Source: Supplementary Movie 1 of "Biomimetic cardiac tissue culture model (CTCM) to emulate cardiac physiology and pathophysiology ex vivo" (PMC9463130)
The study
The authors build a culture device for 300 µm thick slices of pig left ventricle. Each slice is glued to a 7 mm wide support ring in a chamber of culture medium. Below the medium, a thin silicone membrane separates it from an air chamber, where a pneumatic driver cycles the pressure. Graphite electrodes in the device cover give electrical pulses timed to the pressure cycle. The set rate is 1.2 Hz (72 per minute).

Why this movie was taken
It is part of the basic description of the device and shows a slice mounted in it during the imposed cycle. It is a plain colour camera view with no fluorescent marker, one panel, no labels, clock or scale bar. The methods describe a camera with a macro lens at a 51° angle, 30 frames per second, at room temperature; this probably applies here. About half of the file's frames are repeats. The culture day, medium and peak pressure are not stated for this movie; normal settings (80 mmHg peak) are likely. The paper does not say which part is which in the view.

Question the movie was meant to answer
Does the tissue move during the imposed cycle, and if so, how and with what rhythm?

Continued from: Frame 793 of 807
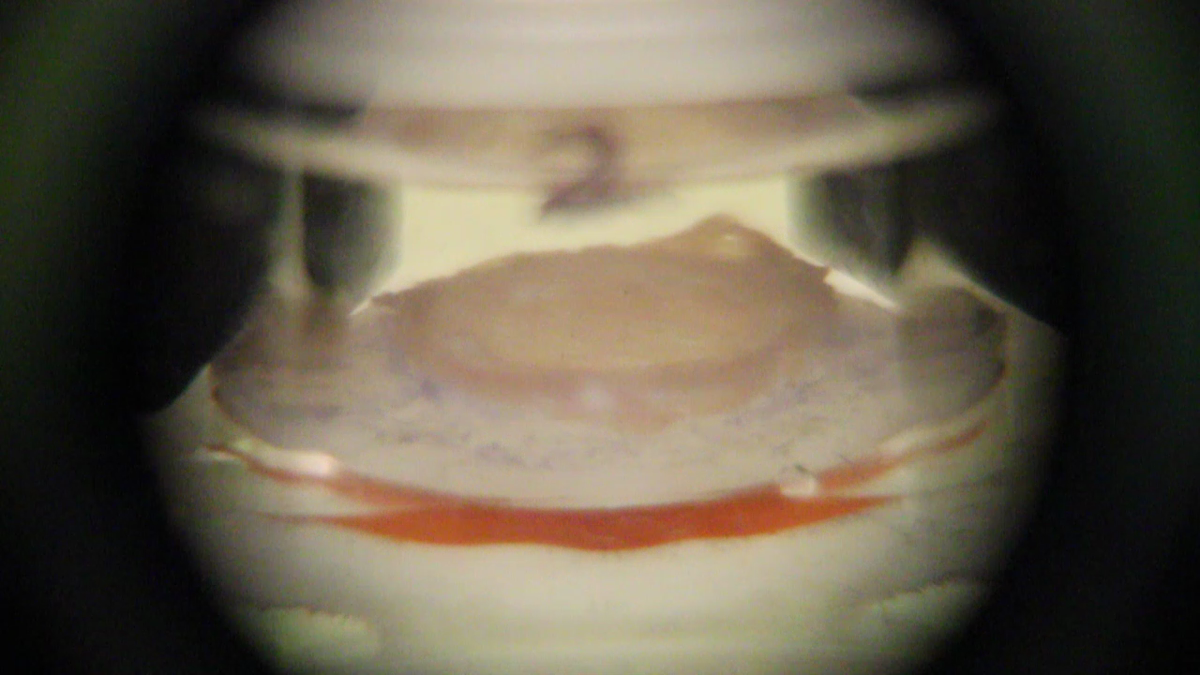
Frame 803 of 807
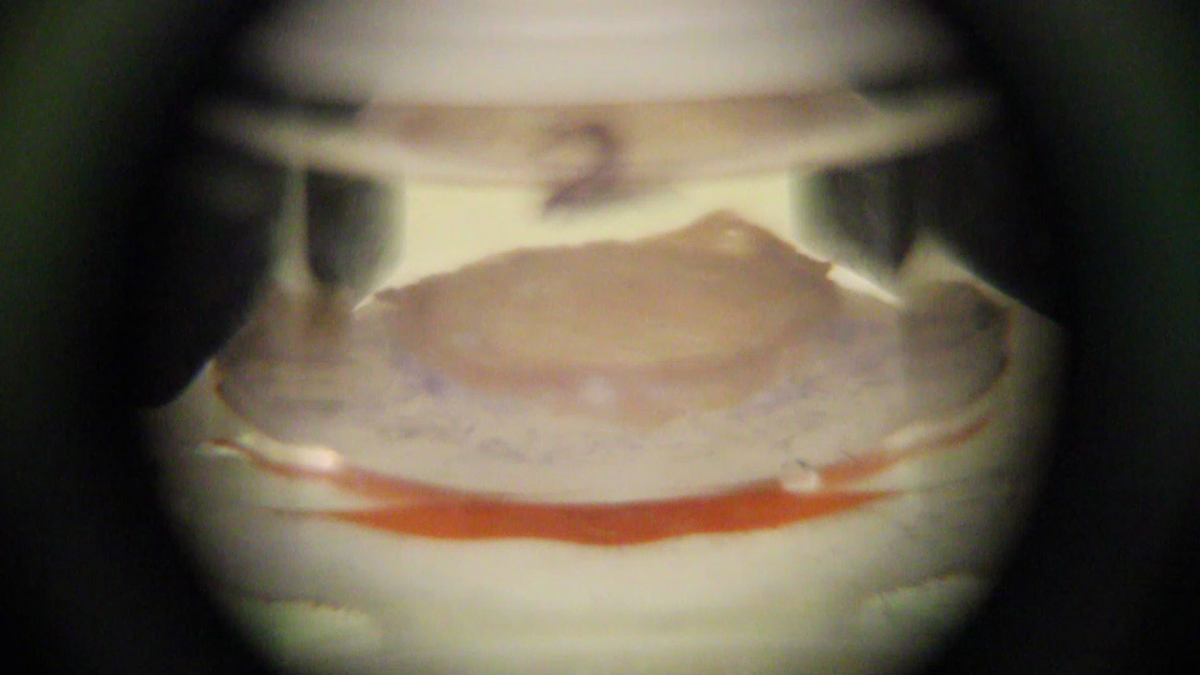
The slice stays in its raised, smoother shape, with no new deformation that can be resolved. The central face remains broad and fairly even, and any difference in its faint streaks is no larger than the variation between neighbouring frames. The slice, far peak, support and posts shift together slightly at the end, so this is chamber or camera movement rather than muscle shortening.

This interval lasts about 0.17 s at 60 frames per second and begins about nine frames after the last rise, so it lies within the 0.5 s raised phase. If that phase is the loaded one, titin and collagen are being held stretched, much as in a filling ventricle. Cardiomyocytes in this phase would be expected to be relaxed or nearly so, with calcium largely cleared and few myosin heads attached, though neither is visible here. The still plateau gives no evidence of a strong twitch during it, but adds no new measure of the rhythm.

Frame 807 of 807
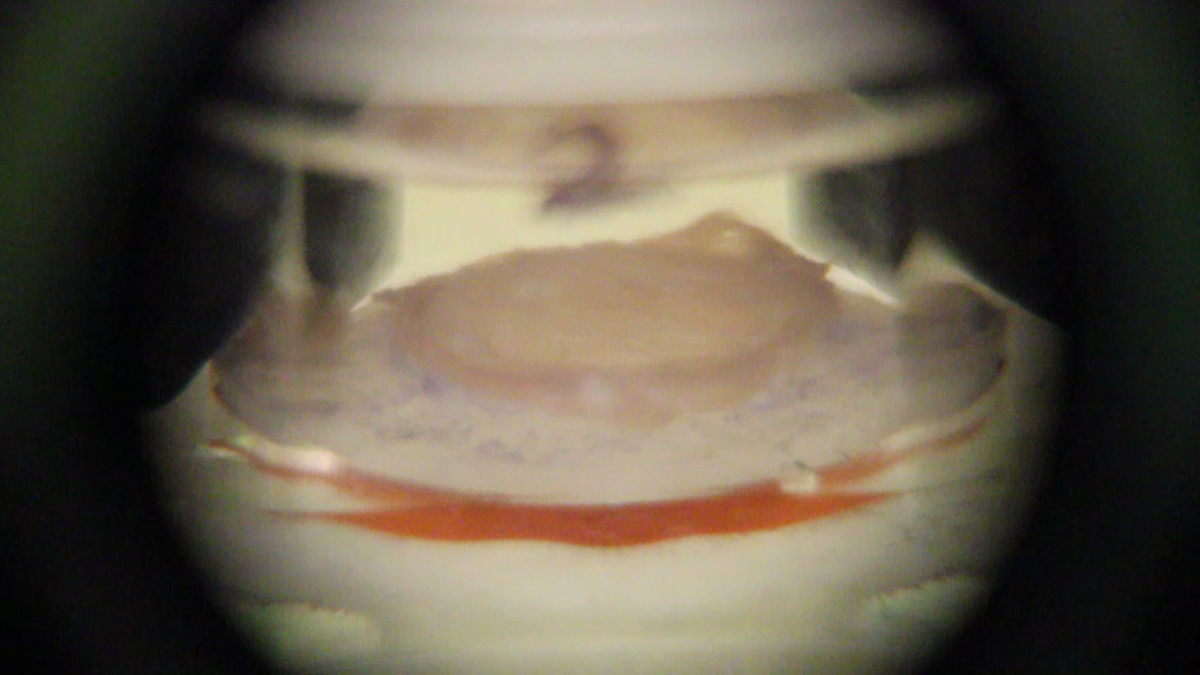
The slice ends the movie still in its raised, smoother shape, with no new stretch, drop or shortening. Its central face stays broad and fairly even, and its margin and far peak keep their spacing from the posts. The tissue, support and posts share one tiny shift, which points to movement of the chamber or camera. The step lasts only about 0.07 s at 60 frames per second and ends 23 frames after the last rise, inside a raised phase of about 30 frames, so no drop was due.

Overall, the slice's centre dropped and rose 16 times within a fixed rim, once every 50 frames, which is 1.2 Hz at that frame rate. Pressure from below, stretching titin and collagen while the centre is up and letting them recoil while it is down, could explain this alone. Whether paced cardiomyocytes also pull, perhaps during the slow extra sinking in each low phase, remains unresolved.

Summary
A thin slice of pig ventricle, glued at its edge, is loaded through the culture medium by air pressure beneath a membrane, with electrical pulses timed to the same cycle. Known heart biology suggests that titin and collagen resist the stretch and recoil, while paced cardiomyocytes may add myosin-driven force.

The slice switches between two shapes while its margin and far peak stay fixed to the support. In one, the centre is raised and the face looks broad and even. In the other, the centre has dropped, the pale area narrows and oblique streaks appear. Marks near the centre move by about a tenth of the slice's visible width. If 30 frames per second were doubled to 60, the movie lasts about 13.4 s and holds 16 drops and 16 rises, with about 0.5 s raised and 0.33 s lowered in each cycle. Each switch takes about 0.03 to 0.05 s. The raised position is regained each time, with no lasting sag or tearing. The raised shape is probably the loaded one: pressure from below should lift the centre, and the cover's rim also lifts slightly whenever the centre rises.

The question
Yes, the tissue moves. Its centre drops and rises reversibly inside a fixed rim, from the first cycle (drop near frame 16, rise near frame 35) to the last (drop near 764, rise near 784). Successive drops are 49.7 to 50.1 frames apart, with a mean of 49.9. That is 0.83 s, or 1.2 Hz, under the doubled-frame timing and matches the set rate to within about 1%; at 30 frames per second it would be 0.6 Hz, so the doubled timing is very likely, though the file carries no clock. The rhythm is steady, without missed or extra beats. The abrupt switches and near-still raised plateau are best explained by pressure being applied and released. Active contraction is neither shown nor excluded.

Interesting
1. Movement is confined to the centre, so cardiomyocytes there may receive more stretch than those near the glue, and could remodel differently. Confidence is high for the central movement, low for its cellular effect. Surface-marker strain mapping, then comparison of sarcomeres and gap junctions in both regions, would test this.

2. The oblique streaks return in the same direction in every lowered phase. They may be shallow folds or aligned muscle and collagen showing as the tissue slackens, meaning that stretch and recoil depend on fibre direction. Confidence is high that they recur, low for their cause. Second-harmonic imaging of collagen and myosin during the cycle, with slices rotated on the ring, would test it.

3. In the lowered phase the centre first rebounds slightly, then keeps sinking slowly, by about a sixth of the main drop, until the next rise; the raised phase shows almost no such drift. This could be viscous creep, draining pressure, or paced cardiomyocytes shortening in a systole-like phase. Pig ventricular slices can produce about 1.3 mN per mm² when paced at 0.5 Hz (PMC10651213), so some active pull is plausible. Confidence is high for the slow sinking, low for its cause. Synchronised pressure, force and calcium recordings, with pacing off or myosin blocked by blebbistatin, would separate them.

